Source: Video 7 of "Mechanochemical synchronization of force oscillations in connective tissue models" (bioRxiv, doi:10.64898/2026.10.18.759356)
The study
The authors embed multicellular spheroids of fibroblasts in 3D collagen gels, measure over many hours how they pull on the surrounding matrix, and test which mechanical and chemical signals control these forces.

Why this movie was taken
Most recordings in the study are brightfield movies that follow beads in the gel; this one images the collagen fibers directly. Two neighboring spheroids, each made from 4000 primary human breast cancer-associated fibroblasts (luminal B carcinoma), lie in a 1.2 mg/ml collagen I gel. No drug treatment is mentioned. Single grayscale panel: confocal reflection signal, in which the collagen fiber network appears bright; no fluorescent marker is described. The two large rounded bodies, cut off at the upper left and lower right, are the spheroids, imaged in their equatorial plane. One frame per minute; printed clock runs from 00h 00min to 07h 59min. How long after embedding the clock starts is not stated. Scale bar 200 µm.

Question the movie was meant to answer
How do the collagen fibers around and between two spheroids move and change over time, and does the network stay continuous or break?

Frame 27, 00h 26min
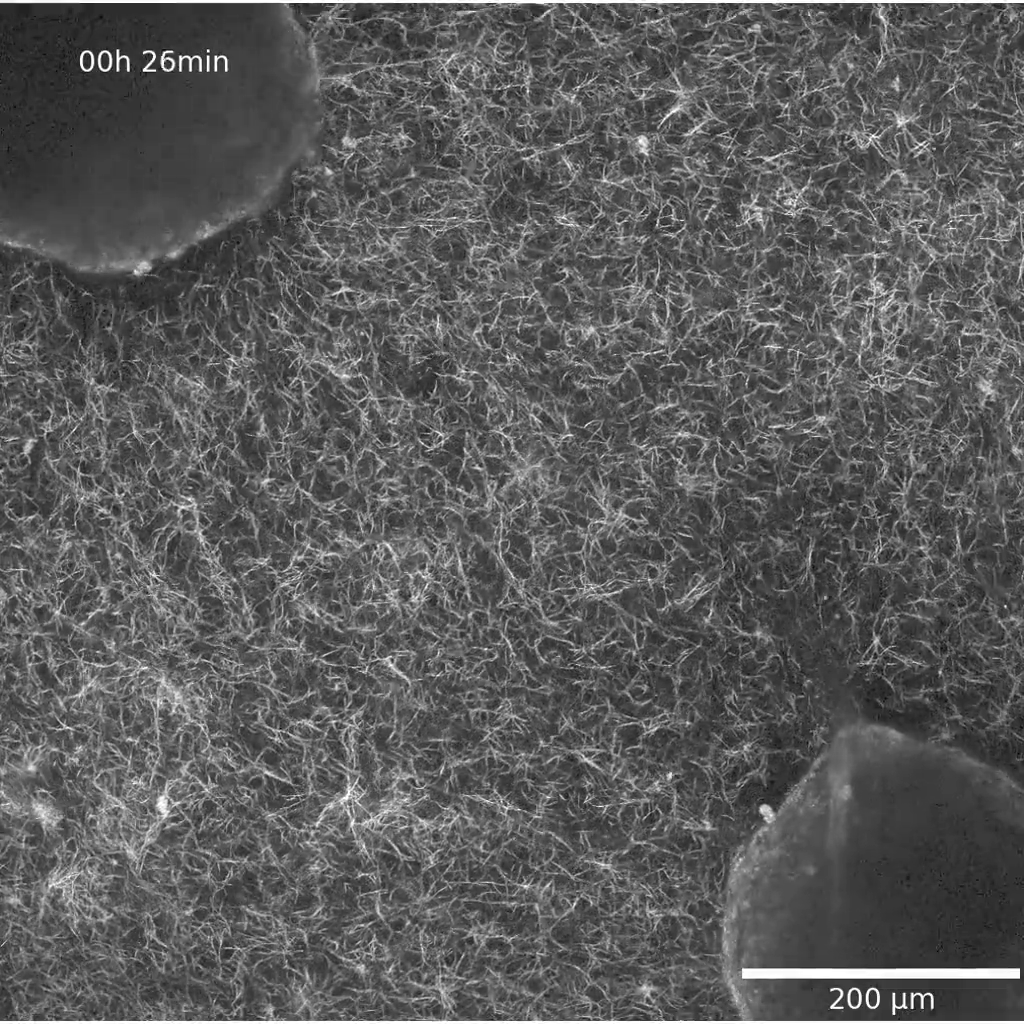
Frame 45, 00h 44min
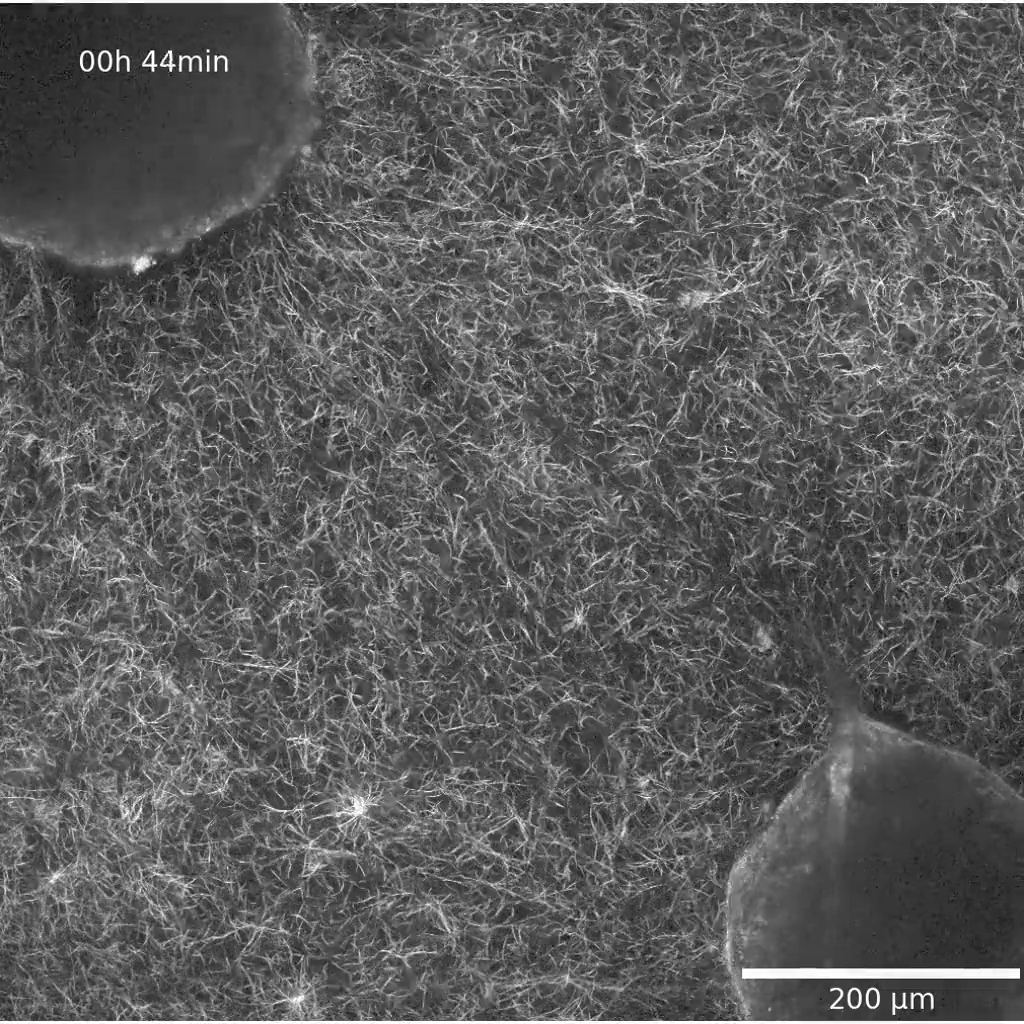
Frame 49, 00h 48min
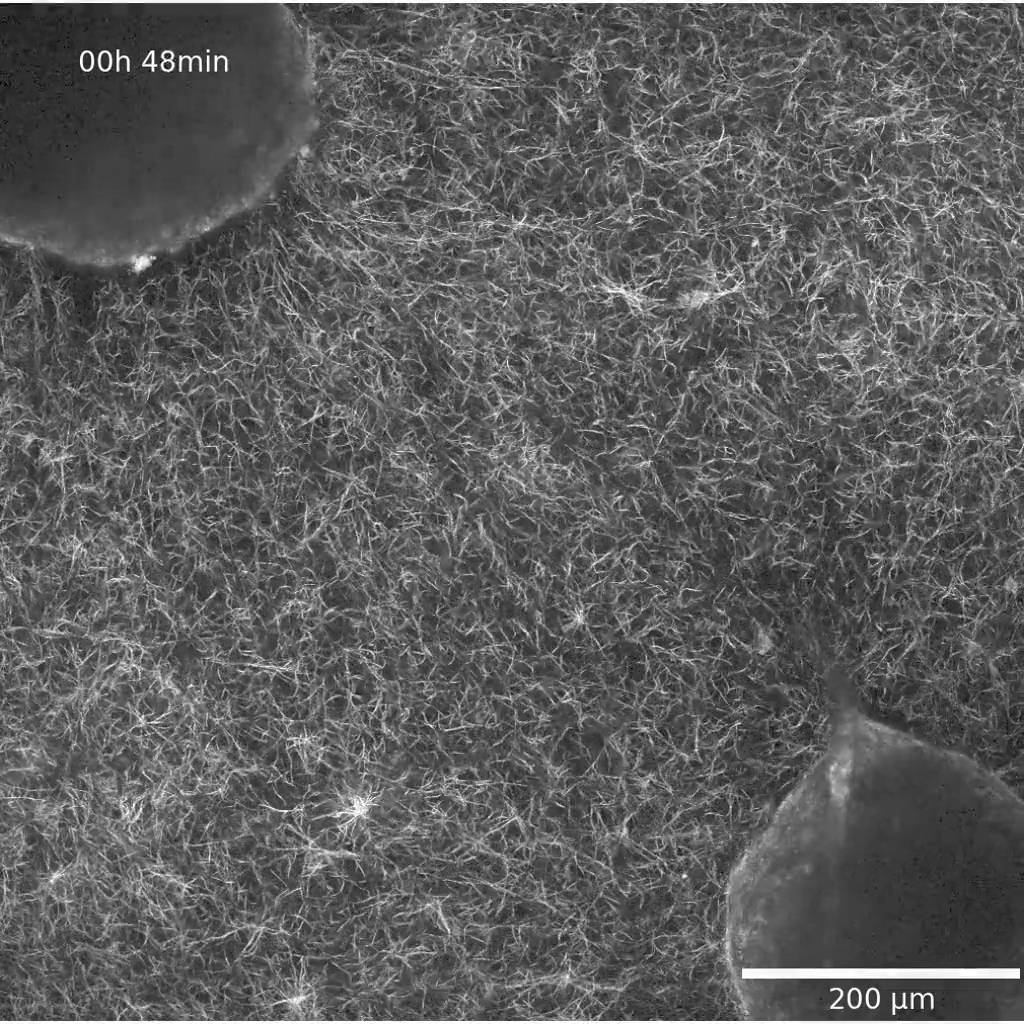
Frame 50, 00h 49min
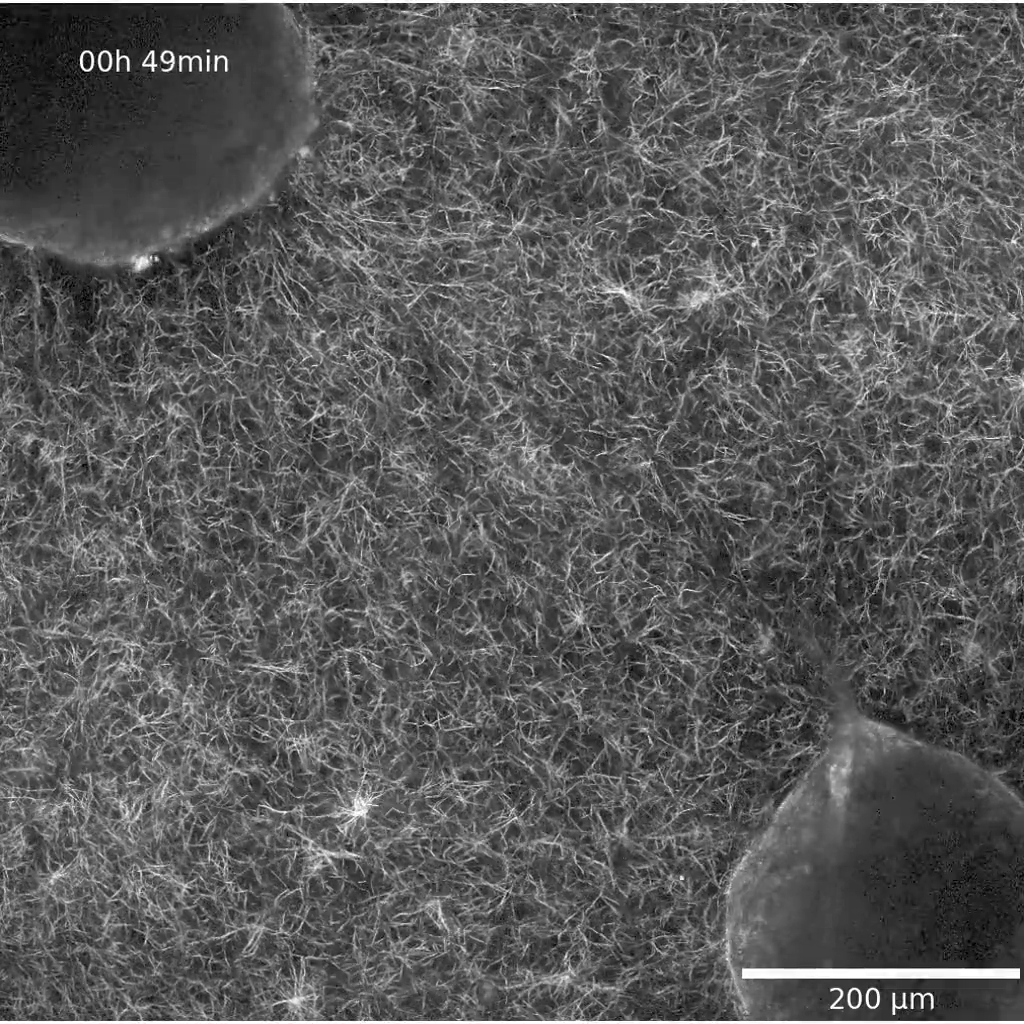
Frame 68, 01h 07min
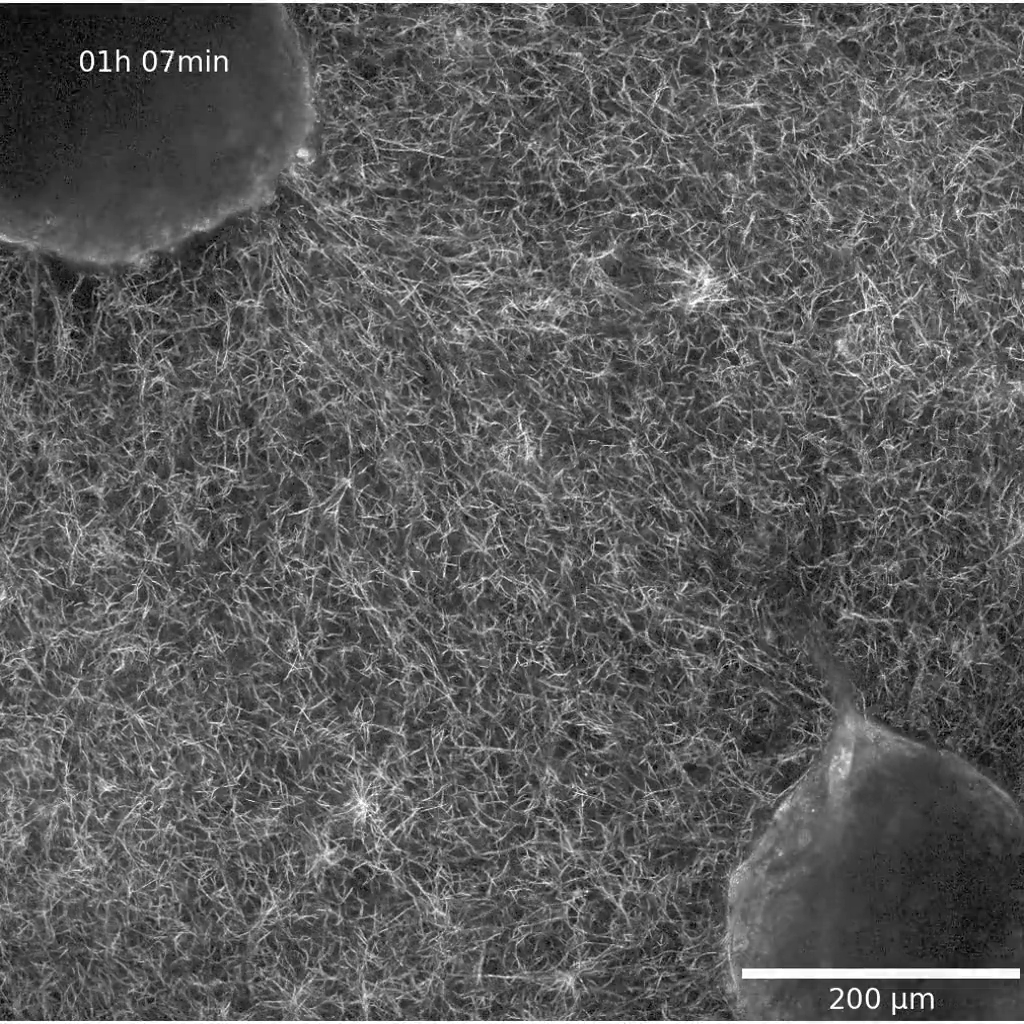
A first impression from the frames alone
Upper-spheroid recoils may follow a rhythm of about one hour. The notes put clear outward recoils near 00h 20min, 02h 35min, 03h 42min, 04h 30min and 06h 55min. Two weaker slips, near 01h 30min and 05h 27min, fill the long intervals. Including them, the spacing is roughly 70, 65, 67, 48, 57 and 88 min, more regular than expected if releases were random, although seven events are few. Release takes about 5-12 min and recovery usually longer, like a relaxation oscillator: tension builds slowly and drops quickly. Synchronised twitches are already reported for primary luminal B spheroids [PMC7192581], so the candidate novelty is the rhythm in fibroblast collectives and the weak events that keep it. A shared calcium, Rho/ROCK or tension-sensitive process is a guess.

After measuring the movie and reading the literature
Collagen recoils are real; hourly rhythm unproven
The gel around one fibroblast ball springs outward at all seven reported times, but one of the seven looks like a shift of the whole gel, the even one-hour beat depends on counting it, and the paper already reports such pulses with an early spacing of about an hour.

The question was whether recoils of collagen around the upper spheroid keep a beat of about one hour, with weak events filling the gaps between strong ones. Two checks came out against it, and one, a spheroid-free gel, could not be run.

The recoils exist. At 7 of 7 listed times the fibres move outward in all three visible sectors, at 0.2-0.3 um/min in the five strong events. Once gel translation and the lower spheroid are fitted, 6 of 7 keep a radial component from the upper spheroid. The exception, at 323 min, is a nearly uniform slip of the gel: translation alone explains 88% of it. Translation also dominates the 155-min event, which nevertheless keeps a radial part. The weak event at 89 min is real and strongest along the fibre band facing the neighbour.

The rhythm hangs on 323 min. With it, the mean interval is 66 min and CV 0.20, unlikely for purely random releases (p = 0.0006) but not clearly so with a dead time of half an interval (p = 0.054). Without it, CV rises to about 0.45. A rule demanding outward motion on all flanks returns exactly the seven events in 6 of 28 settings, within a narrow threshold range; amplitude thresholds do so in 0 of 18. The autocorrelation bump at 67 min is borderline in one signal version of three. Recovery outlasted release in 4 of 7 events if three that never recovered are counted, but slow drift could produce this. So release followed by slow rebuilding fits, and a clock is neither shown nor excluded.

Other movies do not show an hourly beat: 0 of 3 untreated movies measured. A lone CAF spheroid pulses every 25-29 min, and healthy fibroblasts pulse rarely. The lower spheroid here has its own pulses with CV 0.38.

The paper already contains the main result. It calls the oscillations not strictly periodic, describes their fast drop and slow recovery, and plots a CAF interval near 68 min in the first 3 h, shortening later. Its size series gives 30-52 min for 4000 cells over 6 h, so this spheroid is slow but within the spread across cultures. Calcium, gap junctions, Piezo1, ROCK and ERK are tested there; nothing in this movie tests cause. The nearest earlier paper opened, PMC7192581, describes the same twitches.

What remains is small: pulse detection in the paper filters out periods above 60 min, so a slow early clock could be blunted. Deciding needs unfiltered intervals from many isolated spheroids. I put such a clock, as a general early phase, at about 7%.

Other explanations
1. A noisy release clock of about 65 min in this spheroid, with a weak or missed beat near 323 min: about 10%. For: 6 of 28 all-flanks settings; without 323 the gap is 142 min, about two intervals; pulse timing can be fairly regular later in Video 1 (CV 0.13). Against: dependence on 323; autocorrelation p = 0.05, 0.16, 0.36.

2. Stage drift made the strong recoils: about 5%. For: from about 140 min displacement hardly decays with radius; near-minus-far peaks are only 0.06-0.08 um/min for 155, 221, 271 and 413; upper-body patches moved with the gel at 221 (1.9, 1.5 against 2.0, 0.6 um) and at least as far at 271 and 413 (6-8 patches, unreliable). Against: radial term above zero beyond translation in all five strong events; fitted divergence 0.11-0.29 um/100 um in four of them, although event 20 has -0.02 and event 89 has 0.04. At 155 the body moved less than the gel. For 323 min, whole-gel slip is the preferred reading, but stage drift and out-of-view pulling cannot be told apart.

3. Lower-spheroid pulses drive some motion: its events are 24, 122, 175, 265, 312, 346, 421 min, CV 0.38. Events 271 and 413 also carry a lower-source term above zero, so they may be shared.

4. Random releases with a refractory period: not separable from rival 1 (p = 0.054 at 50% dead time).

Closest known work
Source preprint 10.64898/2026.10.18.759356 (= PMC13738475), opened in passages: same cell type, same pulses, same early interval. Left as new: only whether the timing in this one spheroid is more regular than chance, which is unresolved.

PMC7192581, opened in passages: luminal B spheroids show synchronised twitches after 2 h, each about 20 min (about 5 min relaxation, 15 min contraction). Same phenomenon; no rhythm test in those passages.

PMC3653915, abstract only, not opened: periodic calcium oscillations and contraction in single myofibroblasts; a different scale.

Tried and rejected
My own first conclusion, that no uniform rule gives the reader's seven and that an equal event at 120 min was left out, was withdrawn: an all-flanks rule does give the seven and the 120-min step is outward in only part of the field. My first statement that recovery is not slower was also too strong: it was unfinished in 3 of 7.

PIV at 1-min lag was below sub-pixel bias. Field-median subtraction removes true signal. The two-source fit leaves 23% of variance (54% without translation) and leaks between sources. Body tracking has too few patches. A first peak rule for Video 1 missed two pulses. Video 12 control CV is not used (4-min sampling, noisy).

